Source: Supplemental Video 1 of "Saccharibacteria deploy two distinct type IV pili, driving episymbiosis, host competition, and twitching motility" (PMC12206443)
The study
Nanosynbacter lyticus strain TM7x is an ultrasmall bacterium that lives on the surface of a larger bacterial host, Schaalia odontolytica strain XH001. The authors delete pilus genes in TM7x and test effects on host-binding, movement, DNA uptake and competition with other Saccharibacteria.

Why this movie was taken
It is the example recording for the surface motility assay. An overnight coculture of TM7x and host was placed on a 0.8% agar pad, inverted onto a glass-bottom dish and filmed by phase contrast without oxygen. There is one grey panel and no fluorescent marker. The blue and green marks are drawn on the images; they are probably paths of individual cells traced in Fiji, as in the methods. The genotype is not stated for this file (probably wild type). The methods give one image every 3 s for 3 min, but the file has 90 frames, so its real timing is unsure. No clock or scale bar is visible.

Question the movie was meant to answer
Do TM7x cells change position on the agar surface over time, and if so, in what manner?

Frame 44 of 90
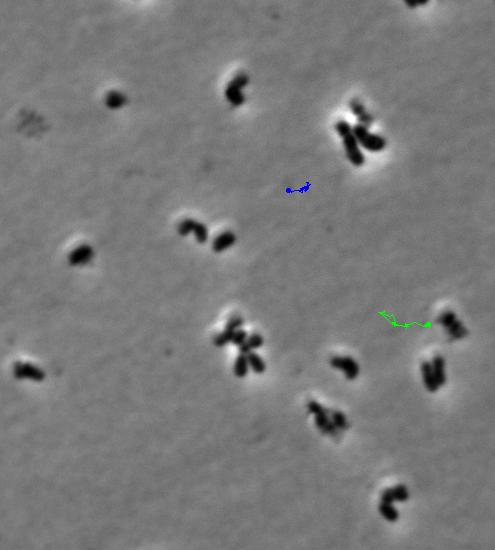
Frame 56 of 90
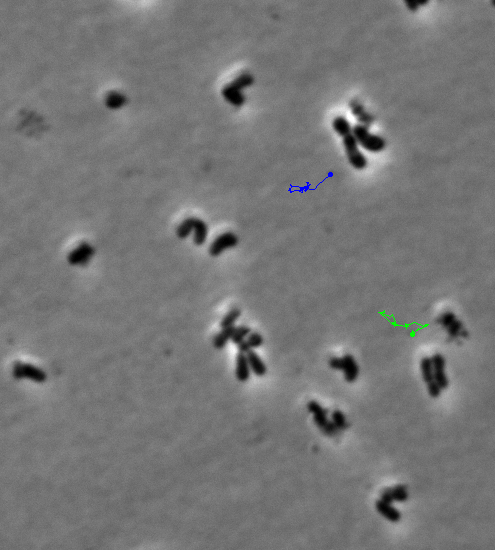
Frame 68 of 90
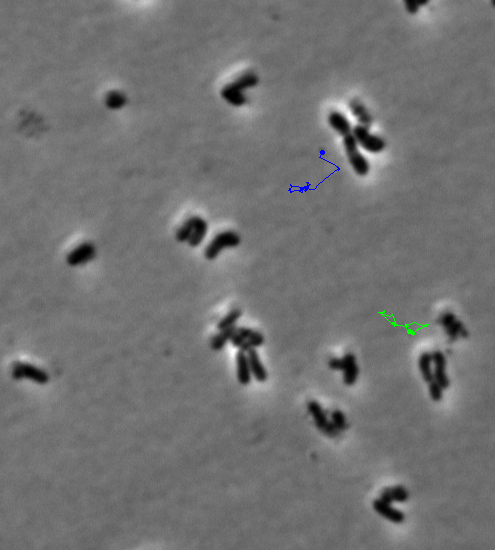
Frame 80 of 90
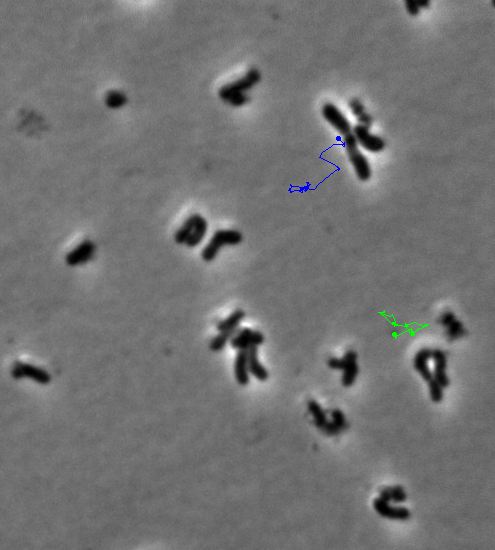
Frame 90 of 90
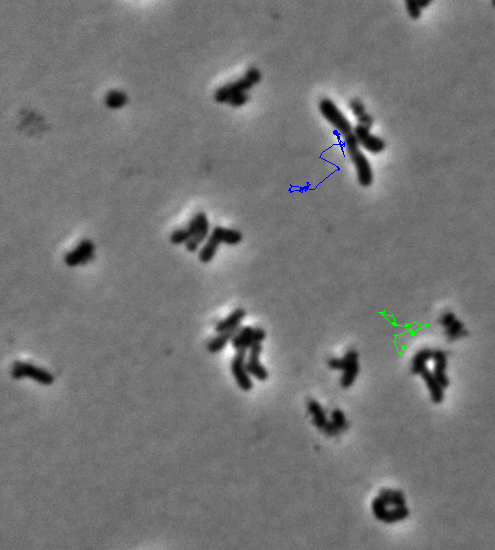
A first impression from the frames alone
A symbiont-sized particle seems to leave one host, cross the gap and land on the next host. Seen: a dark knob on the knobby host is clear in frames 64-66 and shrinks at 67 as a speck appears beside it. At 68 the speck lies in the gap near the neighbouring pair, and from 69 it is gone from the gap while a bump sits on the nearest corner of that pair. Known: TM7x must reach a host to grow. Inference: this may be direct host-to-host transfer over a gap shorter than a host. The donor is a slow-growing knobby host and the recipient a fast-growing one. The elongating pair had been closing the gap, so host growth itself might deliver the recipient within pilus reach.

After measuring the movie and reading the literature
A tiny particle hops between two host bacteria
In one unlabelled recording, a single symbiont-sized particle that had been shuffling along the edge of one host bacterium crosses a narrow gap within two frames and then stays on the corner of the neighbouring host until the movie ends.

What cannot be tested comes first. The movie is unlabelled, the paper has no second movie, and the frames are too far apart to follow a cell continuously. Whether the particle is TM7x, whether pili moved it and whether it infected anything remain unknown.

TM7x lives on the surface of a larger bacterium and must reach new hosts. Within that setting, the movie shows one particle, in one event, passing from beside one host to its neighbour. At frame 66 a dark spot sits on the knobby host's lower edge. At 67 a speck stands about 8 px away, at 68 it is in the gap, and at 69 it lies against the neighbouring pair's corner. Each hop is a matched loss and gain, about 20-30 times the noise, with sums of 921/829, 994/1037 and 575/618. The corner was bright until the speck came and stayed darker to frame 90. Drift was at most 0.3 px.

Across the movie, 85 paired hops formed 14 chains of two or more, and 1 of 14 crossed an open gap between separate hosts. The opposite corner darkens slowly, so growth does not explain the step. Short-lived specks in open field were rare, 8 in 84 frames, though clustered near hosts.

Several results cut against the simple story. The spot had left the host edge at 47, stood just outside until 61 and returned at 62, so it was loosely associated and may have been only a visitor. A second spot moved at 67. Contrast varied between positions, and the last hop carried less signal. Hosts grew about 1.6 doublings, so the interval is probably minutes, not 3 s; at 0.22 um/s a cell could roam between frames. Of ten field specks, 3 moved as well, so motion alone does not identify TM7x.

The gap had narrowed from 30 to about 20 px before the hop. Published wild-type pili are at most 249 nm (Fig. 2), probably shorter than this gap, so 'within pilus reach' is not supported.

The source cites the movie for twitching only; Fig. 3D scores speed and Fig. 5 already models free and bound states. Nearest opened work is labelled Southlakia time-lapse with motile progeny adhering to nearby hosts. What is left is one watched crossing in TM7x coculture: real, modest, cause untested.

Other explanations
1. Two different cells, one leaving or merging as another arrived. For: host pair grew from 309 to 919 px and the lower host from 145 to 429 px, about 1.6 doublings, impossible at 3 s per frame, so much can happen between frames; second mover at 67. Against: paired signal at each hop, no other gap speck. About 0.2.
2. A passing visitor, never bound to the first host. Fits the 15 frames spent just off the edge. This weakens 'leaves one host' but not the hop. About 0.5 within the main explanation.
3. Non-living debris. For: no label, no killed-cell movie. Against: of 10 field specks followed crudely, 7 made at most one step over 4 px in 90 frames, while 3 moved more, 12 steps for the most mobile; this one moved in repeated steps. Mobility is not proof of life. About 0.15-0.2.
4. Host-edge growth or halo. Against: one-frame step with matched loss, then plateau; the opposite corner darkened gradually from 160 to 25. About 0.03.
5. Focal-plane arrival or drift. Against: in-plane sequence, drift at most 0.3 px. About 0.05.
6. Host growth brought the recipient within pilus reach. The gap narrowed from 30 to about 20 px before the hop, which allows it. Against direct reach: published pili average 77 and 122 nm, longest wild-type thick pilus 249 nm, while a 20-px gap is probably near 1 um (scale inferred from host width; no scale bar). Pili may be broken in cryo-ET samples. Untested.

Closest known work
Nearest, opened in passages: PMC10633639. Labelled Southlakia epibionticum time-lapse shows mother cells budding motile swarmers that adhere to nearby hosts, mostly without productive infection. Same: motile progeny reaching hosts on a surface. Different: other species and host, labelled, no single host-to-host trip described in the passages read.
PMC12206443 (source, opened): TM7x twitching and a model of free, tethered and bound states; no hop reported.
PMC12815258 (opened, passages): TM7x daughters dissociate and infect new hosts; bulk assays of energy use.
PMC13754049 (opened, passages): TM7x can detach; free cells in still phase images.
PMC13712787 (opened, keyword passages): matched only in its references.
PMC11055950 (not opened, search abstract only): time-lapse of an epibiotic predator, Bdellovibrio exovorus.
Xie et al., cited by these papers, was not found in the library and not read.
Left as new: one watched, unlabelled crossing between two individual hosts in a TM7x coculture.

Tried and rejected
A count of arrivals and departures at host rims gave 1353 and 740, dominated by growth, and was cut off in printing. Compact changes per step (median 10 dark, 7 light) were inflated by focus shifts and growing edges. Both were replaced by the paired-hop and chain search, which does find the crossing but also picks up host edges. Of 8 single hops whose nearest object changed, only the one at frame 68 is a small spot crossing an open gap; others are segmentation splits in touching clumps, or distant from any host. The 5-px signal sums in a check overlapped for the last hop, so 3-px sums replace them. Steps from the drawn tracks could not be recovered. Fixed-threshold areas were replaced because background fell from 146 to about 114. In a check the outpost peak search was pulled to its window corner in frames 60-62 and 67; positions from a check are used there.

